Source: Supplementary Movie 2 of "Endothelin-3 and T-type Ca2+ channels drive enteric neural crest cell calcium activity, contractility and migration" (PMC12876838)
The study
The authors image calcium in enteric neural crest cells, the migrating cells that colonise the embryonic mouse gut and form its nervous system. They use guts dissected from embryos and kept alive in culture, and test what controls calcium activity and migration.

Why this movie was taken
It is part of the basic description of untreated guts, matching live calcium signals to cell identity. The sample is embryonic midgut (title card: E11-E11.5 midgut; file description: E11.5 ileum). Green is GCaMP6f, a calcium reporter expressed in neural crest-derived cells, brighter when calcium rises. After filming, the gut was fixed, antibody-stained, imaged at the same place and aligned by hand with the movie. The stains are Sox10 (enteric neural crest cells) and Tuj1 (neurons; labelled red in the last frame), so stain images are stills, not live signals. How Sox10 is coloured, and when each stain is shown, is unsure. The file opens with a title card. Spinning-disk confocal; the usual rate in the study is 1 frame per second. Printed clock in min:sec, 04:59 at the last frame. Scale bar 100 µm.

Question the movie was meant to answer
How do calcium signals, if any, relate in position to the Sox10 and Tuj1 stains?

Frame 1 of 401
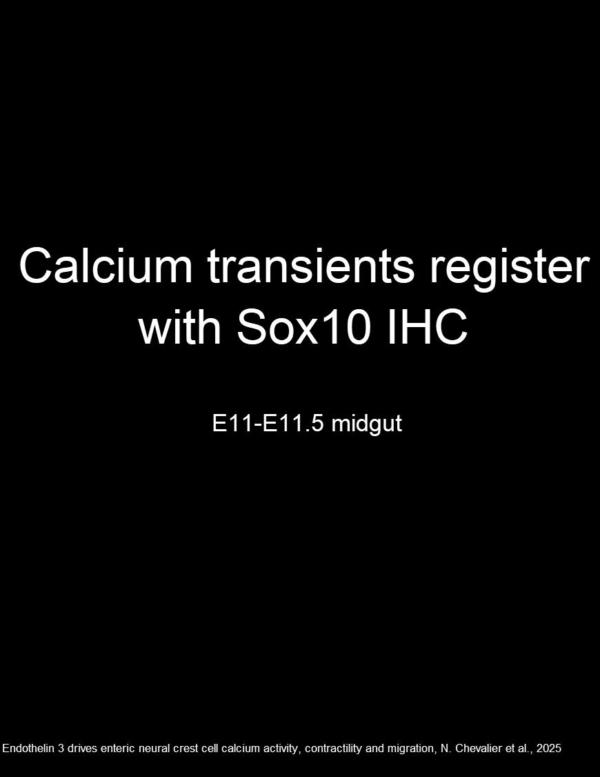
Enteric neural crest cells are the founders of the gut's nervous system. In the mouse they leave the hindbrain-level neural tube, enter the foregut at about E9.5 and migrate tailward through the gut mesenchyme as connected chains, dividing as they go. At E11-E11.5, the stage given here, they have typically recently populated the midgut, and their front lies around the ileum to caecum. Most are still progenitors that express the transcription factor Sox10. A minority have begun to become neurons, losing Sox10 and gaining the neuronal tubulin recognised by Tuj1.

Crest-derived cells in this gut carry GCaMP6f, so a brief rise in cytosolic calcium, released from internal stores or entering through membrane channels, should appear as a flash in a single cell or a spreading group. Because the reporter is carried by the whole lineage, it cannot by itself separate progenitors from young neurons; the later Sox10 and Tuj1 stains are there to do that.

No tissue is visible yet, so the state of the cells is unknown. The title card announces that calcium transients register with Sox10, which is the authors' conclusion. The frames still have to show which cells flash and whether those positions match Sox10, Tuj1 or both.

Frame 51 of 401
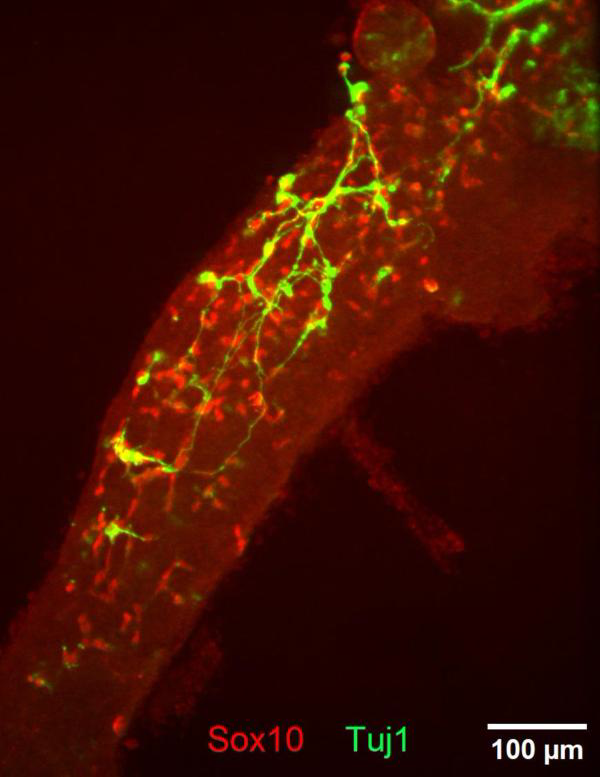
The crest population in this gut contains both expected states: many Sox10-positive cells and a smaller set of Tuj1-positive young neurons. This is a still of the fixed tissue, and the bright branching network is Tuj1, not GCaMP, so it says nothing yet about calcium.

The Sox10 cells lie scattered through the gut wall as separate small bodies, as expected for a transcription factor that sits mainly in the nucleus, and many are away from any Tuj1 fibre, which should help to assign later flashes. The neurons have clustered cell bodies and send long, partly bundled neurites, mostly along the gut. Both populations thin toward one end of the tube, where only short groups of cells remain. That end is probably nearer the migration front; in other E11.5 mouse gut explants, Tuj1 neurites lie close to the most caudal Sox10 cells (PMC4370736). Direction cannot be read from a still.

Several neuronal clusters carry both signals. They may be progenitors turning into neurons, or Sox10 cells lying over neurites in depth.

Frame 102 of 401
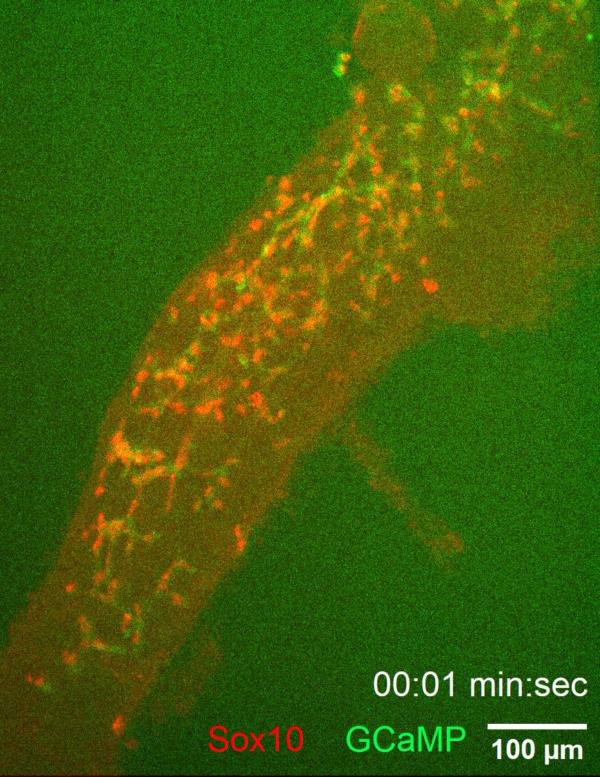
Live recording has only just begun (clock 00:01), and most of the crest cells appear to be near resting calcium, with GCaMP barely above the medium background. The switch from the Tuj1 view is a change of channel, not a response of the tissue, and one time point cannot show a transient.

The resting reporter still outlines the lineage. Faint GCaMP fills cells and processes at or beside many Sox10 bodies and runs along the thick strand where Tuj1 marked bundled neurites, as expected if progenitors and neurons both carry it. GCaMP fills the cytosol while Sox10 marks mainly nuclei, so a progenitor's calcium signal should often lie around or beside its Sox10 body rather than exactly on it. A few GCaMP cells lack obvious Sox10. They may be young neurons, or cells slightly displaced by fixation and hand alignment. The brightest pair, at the gut edge, could have raised calcium or simply more reporter.

With Tuj1 removed, Sox10 signal still shows at several neuronal clusters, through early differentiation, cells stacked in depth or stain bleed-through.

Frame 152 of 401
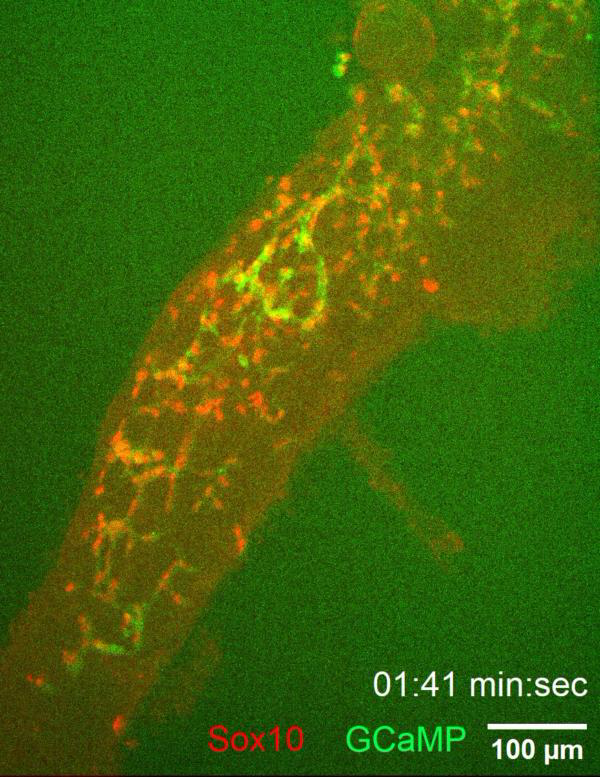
The crest network has produced its first clear coordinated calcium rise. Weak brightening near the junction of loop and strand strengthens from about 01:27. Between 01:31 and 01:35 the near arm and bottom of the loop rise first and the far arm follows two to three seconds later, so the signal crosses about 65 µm at roughly 20-30 µm/s, near the limit of sampling every two seconds. The linked group, about 100 µm across, peaks near 01:37, and its far arm is already falling at 01:41.

This near-to-far order argues for cell-to-cell spread and against a focus or movement artefact. Earlier work links calcium transients in embryonic crest cells to purinergic receptors, and activity in E11.5 mouse ileum survives tetrodotoxin (PMC11363105), so ATP signalling is plausible and sodium spikes look unnecessary. This movie tests neither.

Before it, activity was local. A cluster along the gut from the loop was active at 00:20-00:55, a cell beside the strand flashed near 00:47, and a cell toward the sparse end flashed at 00:59, about as brightly as the loop later did, with neighbours active from 01:15 on. The edge pair flashes too: one cell peaks near 00:21 and 01:25, the other near 01:07.

Several Sox10 bodies sit on the active loop, so progenitors probably take part, but overlying young neurons remain possible.

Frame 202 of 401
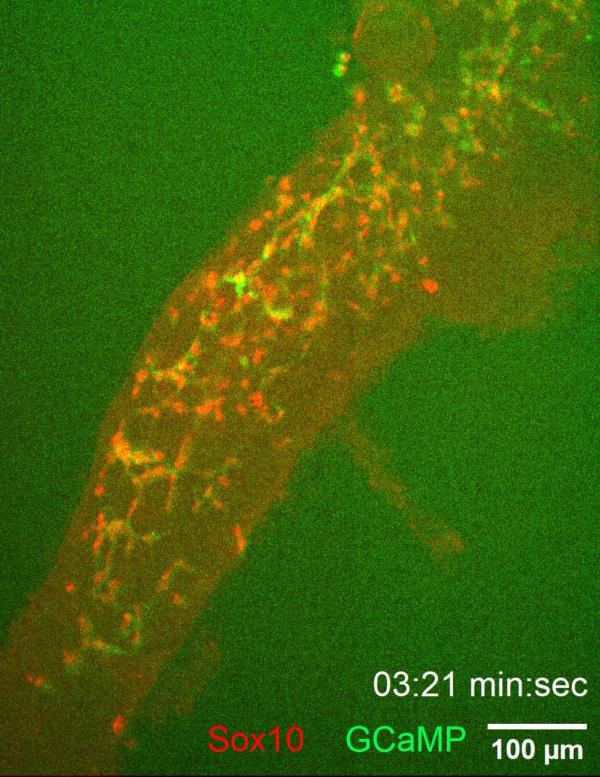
The crest network has dropped back from its coordinated rise to sparse, local activity. The far arm was at baseline by about 01:45 and the near side by about 01:57, so the rise lasted roughly ten seconds at half height and the cells cleared calcium quickly, probably by pumping it back into stores and out across the membrane.

Individual parts then acted separately. Toward the sparse end a cell peaked at 01:49, after the loop had faded. The bottom of the loop rose again between 02:07 and 02:15 and has stayed above baseline ever since, a sustained rise lasting over a minute. A cell on the far side of the strand switched on near 02:17, stayed bright to about 02:45 and was dark by 03:01; its peak is clipped in the display, so its duration is more reliable than its height. The small branched cell or cluster where loop meets strand jumped up at about 03:13 to 03:17 without the rest of the loop. It was among the first parts to rise in the coordinated event, so its activity does not always recruit the network.

The bottom patch contains a Sox10 body and the flaring cell partly overlaps one. Because GCaMP fills the cytosol, this fits progenitors, but Tuj1 has still to be compared.

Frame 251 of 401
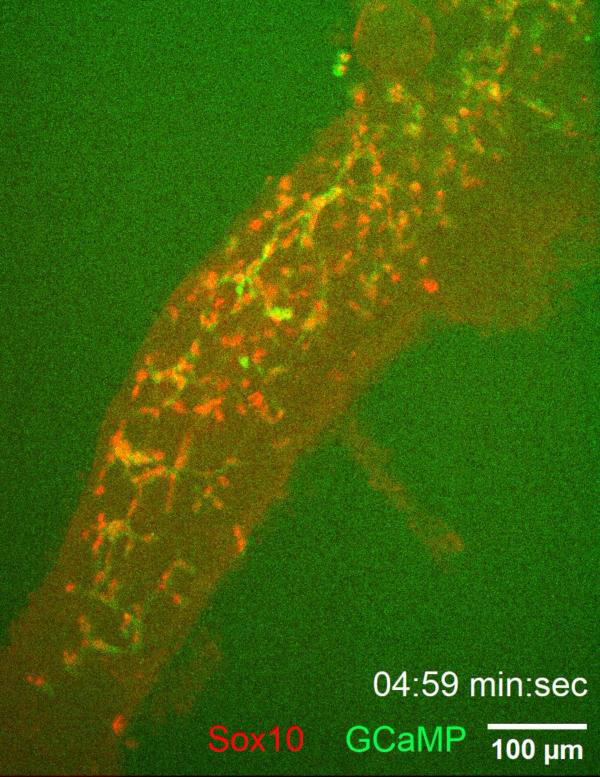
The crest network ends this recording with scattered local calcium activity and no second coordinated rise. The branched cell or cluster stayed at its peak until about 03:35, fell to about half by 03:57 and remained above its resting level to the end, without recruiting the loop. Neighbours may have been refractory, or its signal too weak to spread.

The bottom of the loop sagged to about a third of its earlier level near 04:23, then climbed again to 04:59. It never returned to baseline, so this is a slowly varying, sustained elevation; separate firing beneath it cannot be resolved.

New activity was local. A cell beside the branched one, overlapping a Sox10 body, flared with a peak near 04:01, and a thin process toward the sparse end lit from about 04:15, peaking near 04:37. Closer to the sparse end a small cell flared at 03:51 to 03:57 and a linked process rose modestly near 04:29. One edge cell flashed again near 03:43.

Identity remains mixed: several active sites lie on Sox10 bodies, but a rounded cell beyond the loop, rising steadily from about 04:11, has no obvious Sox10 and could be a young neuron. More than half of the Sox10 bodies showed no clear rise, so Sox10 does not predict firing within five minutes.

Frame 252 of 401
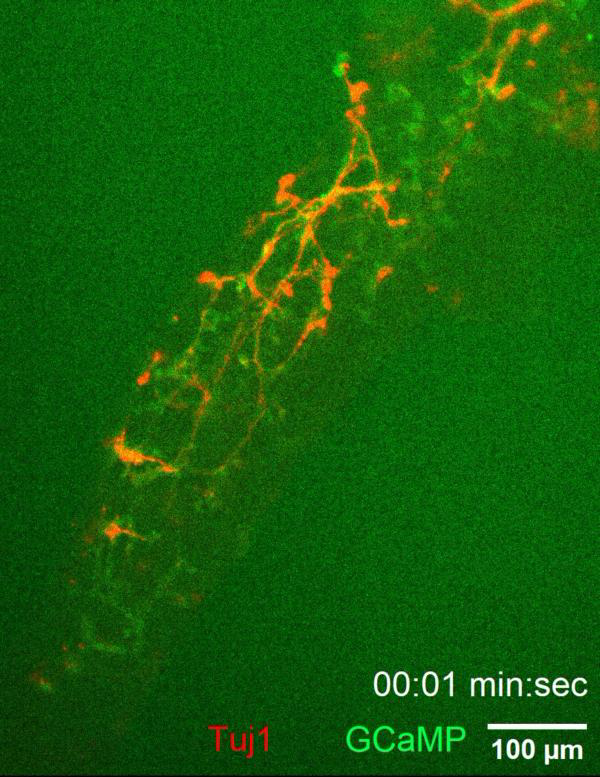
The crest network has not changed state here. The clock returns to 00:01 because the same recording is replayed with Tuj1, and the apparent calcium drop is a return to the low activity of the start.

The neuronal stain now helps identify the earlier flashes. The branched cell where loop meets strand touches a Tuj1 cell body's process on one side and a neurite on the other, and one arm overlaps the process, so with Sox10 at the same spot it could be a progenitor touching neurons or a cell in transition. The repeatedly active bottom of the loop lies just beyond a neurite crossing and mostly lacks Tuj1; with a Sox10 body inside it, a progenitor is more likely. The strand follows bundled neurites, so young neurons could have joined the coordinated rise.

The rounded cell beyond the loop carries only a weak Tuj1-like signal. Together with its lack of Sox10 this keeps a young neuron possible, although bleed-through from its bright GCaMP could look the same. Toward the sparsely populated end, the GCaMP-outlined group is largely without Tuj1, so its activity probably came from progenitors. Calcium activity therefore does not seem restricted to neurons.

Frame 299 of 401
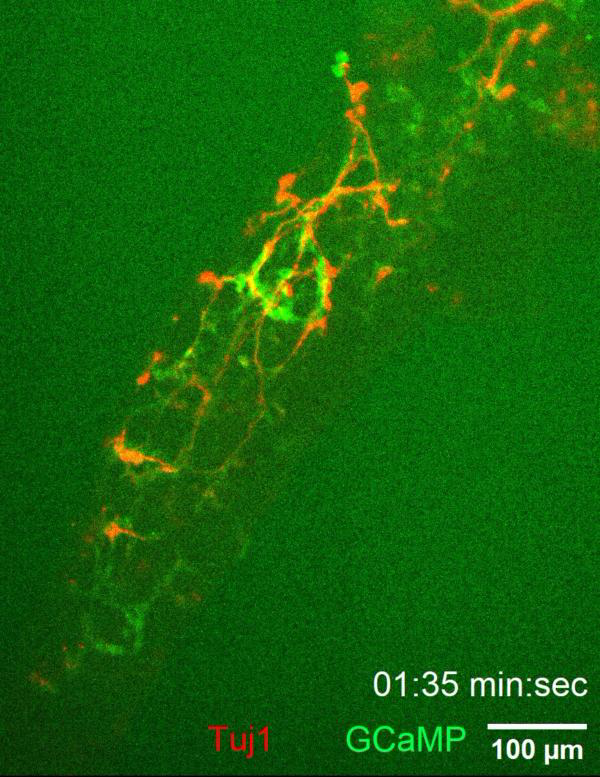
The crest network produces the coordinated rise again at the same clock time, as expected of a replay, and the Tuj1 overlay now shows which cells take part. The near arm and bottom of the loop are already bright at 01:33, and the far arm joins by 01:35, so the rise starts beside the branched cell and crosses the loop within a few seconds.

The broad lower part of the loop has little Tuj1 and is probably progenitor. The near arm overlaps the neurite strand throughout. The far arm runs just inside a chain of Tuj1 cell bodies and has the same shape; a mismatch of about 8 µm between the live gut and the fixed stain would put it on those neurons, so it cannot be assigned to progenitors. The rise therefore probably involves both cell types.

Earlier, single Tuj1-poor cells beside the strand flared near 00:47 and 01:19 without recruiting the loop. The Tuj1-poor group toward the sparse end flashed separately at 00:59 and again near 01:15, supporting progenitor activity there. The edge cells, which carry Sox10 and sit at the tip of a Tuj1 chain, also flashed on their own schedule, one peaking near 00:21 and 01:25.

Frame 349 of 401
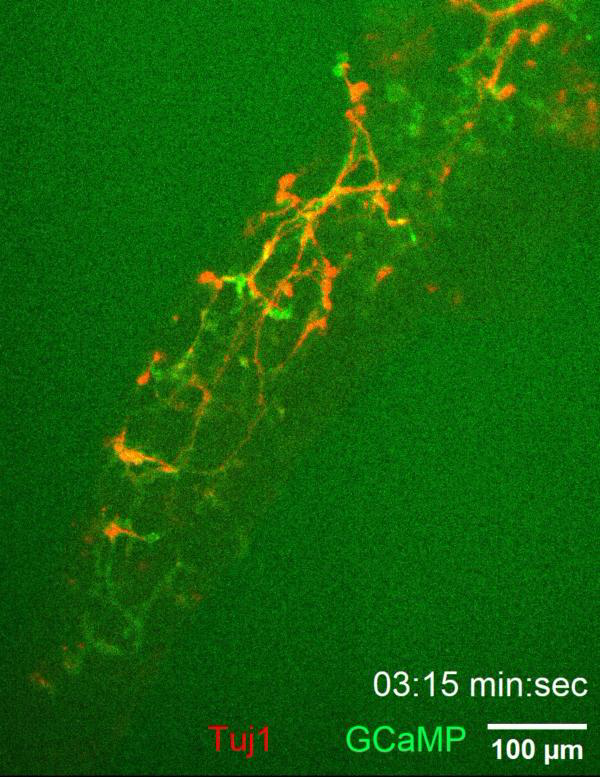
The crest network extends its coordinated calcium rise a little beyond the loop and then clears it quickly. Between 01:37 and 01:41 thin processes running from the neurite crossing toward the sparse end light up along Tuj1 neurites, peaking about two seconds after the loop, so young neurons probably take part, although progenitor processes lying along the neurites could look the same. The far arm is at baseline by 01:45 and the near side by about 01:57. A Tuj1-free cell toward the sparse end peaks at 01:49, so the two areas are not locked together.

The bottom of the loop rises again by 02:15 and stays raised to 03:15 as a compact Tuj1-poor patch below the neurite crossing. The cell across the strand is bright from about 02:17 to 02:50, lies just beyond a neurite tip and lacks clear Tuj1. Both overlap Sox10 at least partly and are probably progenitors, perhaps influenced by nearby neurites, although contact is not evidence of signalling.

By 03:15 the branched cell is active, and its arm toward the neuron overlaps Tuj1, so it stays ambiguous. A small new flash beside a neuron's process near the sparse end is equally ambiguous.

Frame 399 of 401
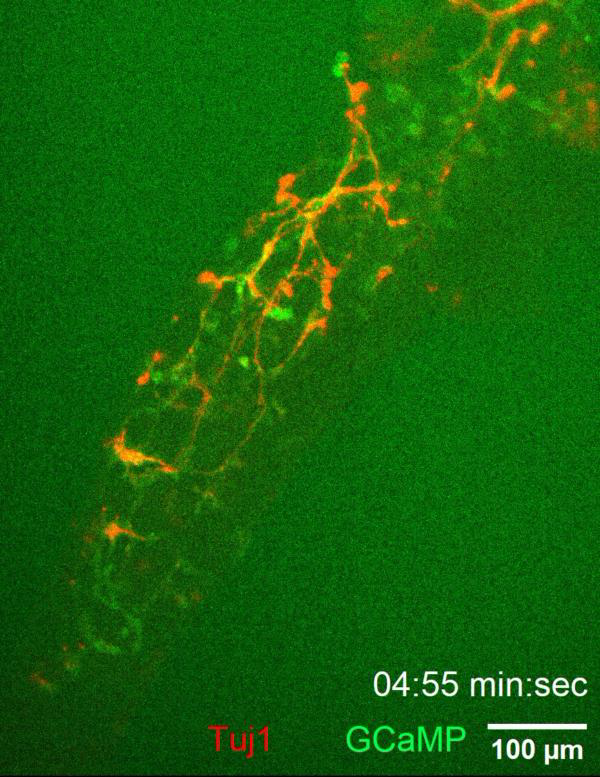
The crest network finishes the replay with asynchronous local calcium activity and no second coordinated rise. The branched cell is at its peak until about 03:35 and then falls to a partly raised level without recruiting the loop. A cell beside the neurite running from it toward the sparse end peaks near 04:01 and is nearly quiet by 04:21. It is mostly without Tuj1 and overlaps Sox10 strongly, so it is probably a progenitor with a transient of about 15 seconds. The Tuj1-poor patch at the bottom of the loop dims to about a third near 04:23 and climbs again by 04:55 without reaching baseline in between, a slowly varying elevation rather than clear separate transients.

Neurons are not excluded. From about 04:15 a thin process lights along a faint Tuj1 neurite, peaks near 04:37 and fades by 04:55, either in the neurite itself or in a progenitor process lying along it. The rounded cell brightens steadily from about 04:11; its faint Tuj1-like signal and lack of Sox10 keep a young neuron possible.

Overall, activity lies near both stains more often than displaced stains would. More local rises overlie Sox10 alone than Tuj1 alone, which favours a large progenitor share, but about half touch both. Hand alignment and stacking in depth limit single-cell certainty.

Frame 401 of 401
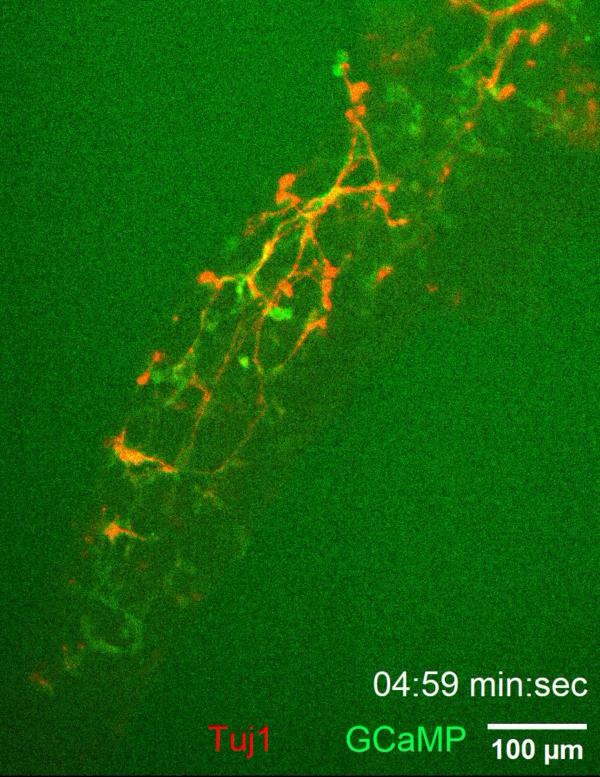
The crest network does not visibly change over these last four seconds, so the recording stops with some cells still active. The Tuj1-poor patch at the bottom of the loop and the rounded cell beyond it stay bright from 04:55 to 04:59, near the top of rises that have built for about half a minute or more, while the rest of the loop remains quiet. GCaMP6f dims within about a second or so once calcium falls, so this persistence means that calcium itself stays raised. That fits slow release from stores or sustained entry better than a single neuronal spike, although repetitive firing in a young neuron could look similar.

Toward the sparse end, the linked Tuj1-poor cells remain faintly visible, with no change beyond the noise.

Lack of Tuj1 makes a progenitor likely, and a signal beside rather than exactly on a Sox10 body is what a cytosolic reporter and a mainly nuclear marker should give. The movie supports calcium activity outside the Tuj1 network, probably largely in progenitors, without excluding neurons.

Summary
Enteric neural crest cells form a connected network of Sox10-positive progenitors and fewer Tuj1-positive young neurons in this embryonic midgut. GCaMP6f reports calcium in both. Activity is local and scattered at first: a cluster is active at 00:20-00:55, and a cell toward the sparsely populated end flashes at 00:59, with neighbours following to 01:49. Between 01:31 and 01:35 a loop of cells about 100 µm across lights up from its near side to its far arm in two to three seconds, roughly 20-30 µm/s. It peaks near 01:37, spreads faintly along neurites beyond the loop, and is back near baseline at 01:45 (far arm) to 01:57 (near side). Activity then becomes local: the bottom of the loop rises by 02:15 and stays raised, dipping near 04:23, to the end. A branched cell beside the strand jumps up near 03:15 and stays partly raised, and a rounded cell brightens steadily from about 04:11. No second coordinated rise follows. The near-to-far order favours spread from cell to cell, and pumps probably ended the rise, but neither mechanism is tested here. The Tuj1 half replays the same five minutes, so it adds identity information, not a second experiment.

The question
The movie answers this partly. Calcium activity follows the crest network and lies near both stains more often than displaced stains would. Of about 176 local rises picked out by a simple threshold, 50 overlie Sox10 alone, 18 Tuj1 alone and 91 touch both. Clear Sox10-side examples are the bottom patch, the cell near 04:01 and the largely Tuj1-free group toward the sparse end. GCaMP is cytosolic and Sox10 mainly nuclear, so signals beside Sox10 bodies still fit progenitors. This favours a large progenitor share, as the authors' title says, but does not exclude neurons: neurites below the loop brighten in the coordinated rise, the near arm follows Tuj1, and the far arm would fit a Tuj1 chain after a shift of about 8 µm. More than half of the Sox10 bodies show no clear rise in five minutes, so Sox10 does not predict firing. Hand alignment, depth overlap and the lack of a single view with both stains and GCaMP prevent certain single-cell assignment.

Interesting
The coordinated rise crosses the loop and leaves it only along thin processes that match Tuj1 neurites, while many nearby Sox10 cells stay quiet. I am confident of the order and the near confinement, less of whether neurites or progenitor processes carry it. Activity in E11.5 ileum resists tetrodotoxin, and purinergic receptors have been implicated (PMC11363105). In a companion movie, added ATP, with the endothelin receptor blocked, raises calcium across the whole network. Faster imaging with gap-junction or purinergic blockers would test the route.

The bottom of the loop joins the coordinated rise for about ten seconds, then holds a slowly varying elevation for more than two and a half minutes. One cell may therefore have two kinds of calcium signal, a fast shared one and a slow private one. I am moderately sure, from one site in one gut. Removing external calcium or blocking store release during each phase would separate them.

One cell of the pair at the gut edge flashes near 00:21, 01:25, 02:37 and 03:43, about every 64-72 seconds, out of step with the rest. It carries Sox10 and sits at the tip of a Tuj1 chain. Four flashes suggest a rhythm but do not prove a pacemaker; longer recording would.

